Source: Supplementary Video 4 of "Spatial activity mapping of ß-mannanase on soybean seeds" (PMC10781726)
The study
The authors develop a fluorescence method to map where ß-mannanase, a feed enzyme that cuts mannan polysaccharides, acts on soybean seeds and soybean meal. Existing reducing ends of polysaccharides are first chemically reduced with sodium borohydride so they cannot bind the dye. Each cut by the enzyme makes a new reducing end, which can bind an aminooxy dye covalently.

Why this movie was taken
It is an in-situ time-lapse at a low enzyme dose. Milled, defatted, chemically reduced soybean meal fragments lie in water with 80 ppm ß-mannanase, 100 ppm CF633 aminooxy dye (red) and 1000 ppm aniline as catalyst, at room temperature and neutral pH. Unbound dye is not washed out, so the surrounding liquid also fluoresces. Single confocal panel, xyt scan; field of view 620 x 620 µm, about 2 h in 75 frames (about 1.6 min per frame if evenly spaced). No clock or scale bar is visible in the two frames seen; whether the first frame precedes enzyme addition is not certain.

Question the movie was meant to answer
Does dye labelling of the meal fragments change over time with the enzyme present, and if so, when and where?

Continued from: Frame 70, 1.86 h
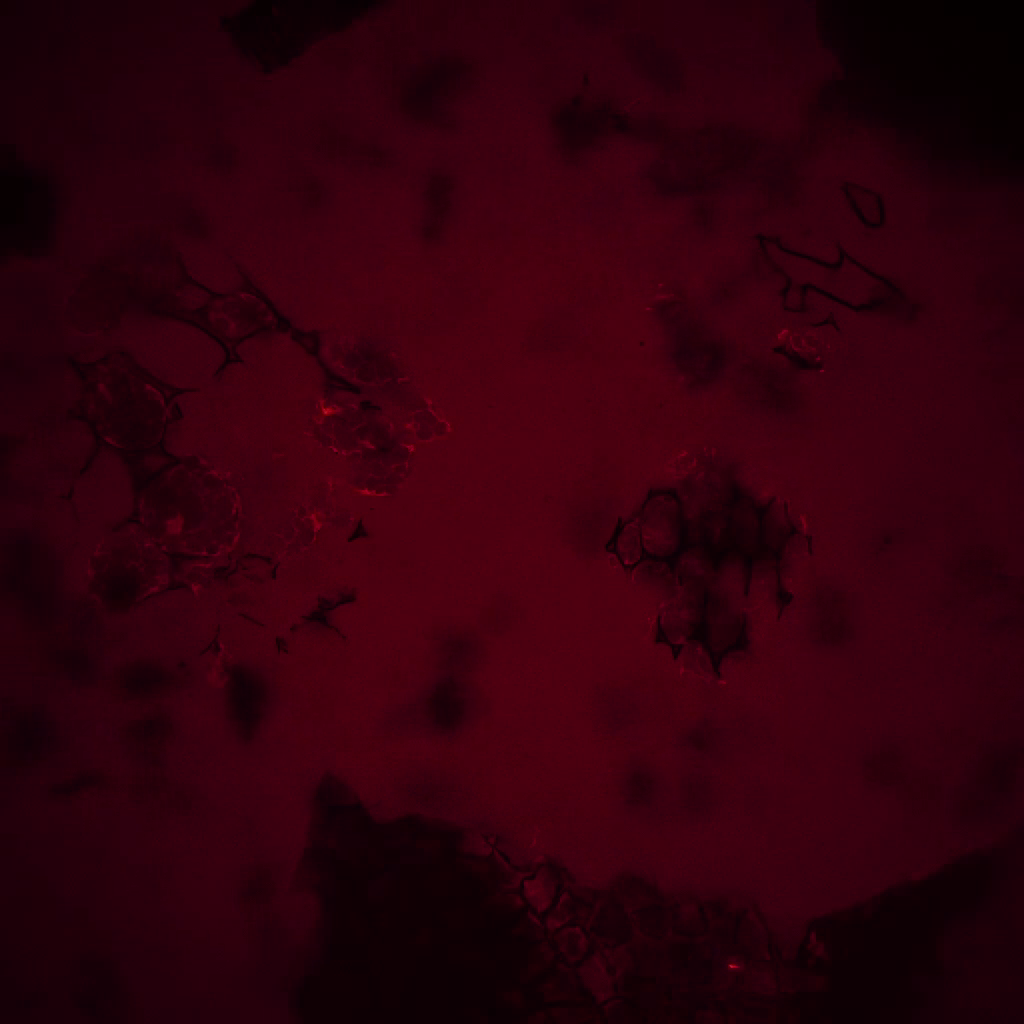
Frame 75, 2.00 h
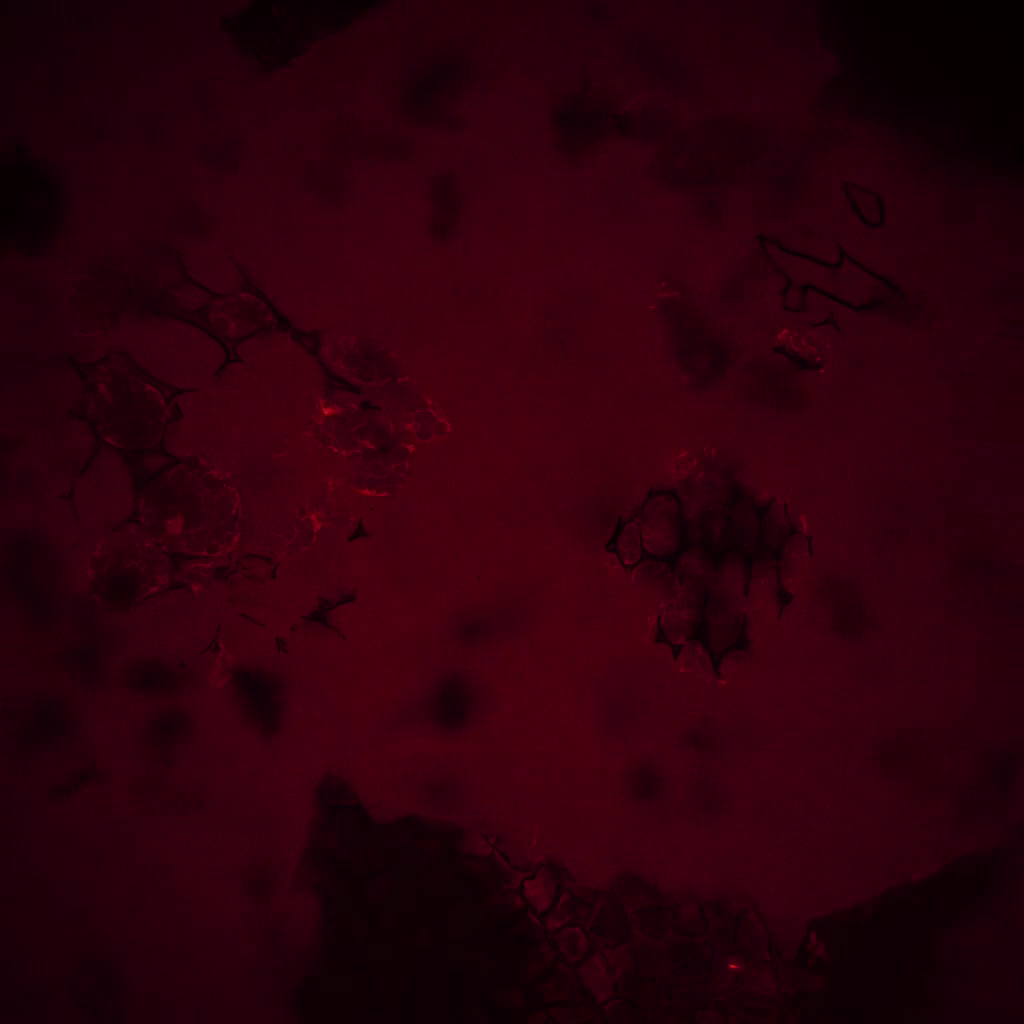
The labelled sites hold their dye over these last eight minutes, with no clear further gain. The granule network on the left clumps, the torn remnant, the margins of the multicellular clump and the spot in the large lower fragment all stay in place at similar strength. The brightest sites have been almost flat since about 1.7 h, which may be the start of a plateau. However, the liquid keeps dimming, by about another 9% and well beyond frame-to-frame variation, so the labelled sites rise relative to it. The dimming is uneven across the field. Shading by drifting material or a change in optics is probable, and using up the dye is not shown, since visible bound dye covers so little tissue. If light delivery is falling, it could hide continued binding.

The thin walls finish intact and darker than the bath. Over two hours, then, label first became visible at isolated points, spread clearly after about an hour, and stayed selective for granular contents and some exposed edges. Continued cutting of accessible mannan would fit this, and so would gradual dye binding to storage protein. Slow dye chemistry fits less well, because the same dye and aniline stain unreduced meal within a minute. A no-enzyme control would test enzyme dependence, and washing would reveal any wall label hidden by free dye.

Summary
The tissue is dead soybean meal, so the possible actor is ß-mannanase. Each cut in mannan exposes a reducing end, which can form an oxime with the aminooxy dye. At 0 h, walls and probably protein-rich clumps were darker than the free dye, consistent with good capping and little bound dye. One faint spot in an opened compartment of the large lower fragment was already there. It brightened steadily and exceeded the liquid by 0.51 h. Specks marked a torn remnant by 0.78 h and a clump edge clearly by 1.05 h. From about 1.1–1.3 h, label spread as granular rims over the left clumps and to the outer edge of the multicellular clump. By 1.59 h it formed a thin network around darker granules, and by about 1.7 h the brightest sites stopped gaining much. Exposed thin walls stayed dark and intact. Gradual cutting would fit this course, but slow dye binding to protein is not excluded. Suspended fragments drifted with liquid flow, and the liquid dimmed by about a quarter, mostly after 1.6 h at an increasing pace in parts of the field.

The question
The movie answers this partly. Labelling does change with enzyme present: one faint spot at 0.00 h, isolated points at 0.51–1.05 h, and clear, selective label from 1.32 to 2.00 h. It appears on granular clump surfaces, the torn remnant, some edges of the multicellular clump and some opened compartments of the large lower fragment, but not visibly on the thin free walls. The brightest sites flatten in the last quarter hour, although the dimming liquid makes a true plateau uncertain. The authors' unreduced meal stains in walls and contents within a minute at the same dye and aniline doses, with no significant gain by 10 minutes. Slow oxime chemistry is therefore a weak explanation for the delay, and slow formation or exposure of dye-binding sites is likelier. The movie cannot show that mannanase causes the label, because it has no enzyme-free control. Unwashed dye also hides weak wall label, so the visible onset is later than the first binding.

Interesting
First, label outlines rounded granules in the clumps, while exposed walls stay dark. In the authors' 24 h movie of the same treatment, loose cell contents are again bright beside dark thin walls, so the contrast is not just a matter of a short exposure. Mannan residues may lie between protein bodies, or dye may bind protein surfaces or residual cytoplasm. I am confident of the pattern but not its cause. Mannan antibodies, a protein stain, and inactive-enzyme or protease-treated samples would separate these.

Second, several clumps and cell interiors lighten towards the liquid's brightness, even though the liquid itself dims, and the oval body beside the left tissue fades strongly by 1.59 h. Contents may hydrate, dissolve or slowly admit dye, though movement out of focus is possible, especially for the oval body. I am moderately sure of the lightening. Z-stacks, an inert dye and protein release measurements would test it.

Third, the spot in the large fragment is visible from the first frame, earlier than the other label, and its signal grows about two and a half times before flattening near 1.7 h. Uncapped ends may explain its presence at the start, but accessible ends should fill within minutes, so the long rise suggests new or newly exposed binding sites, perhaps very accessible mannan. I am fairly sure of its timing. Imaging before enzyme addition, repeating borohydride treatment and washing would help.

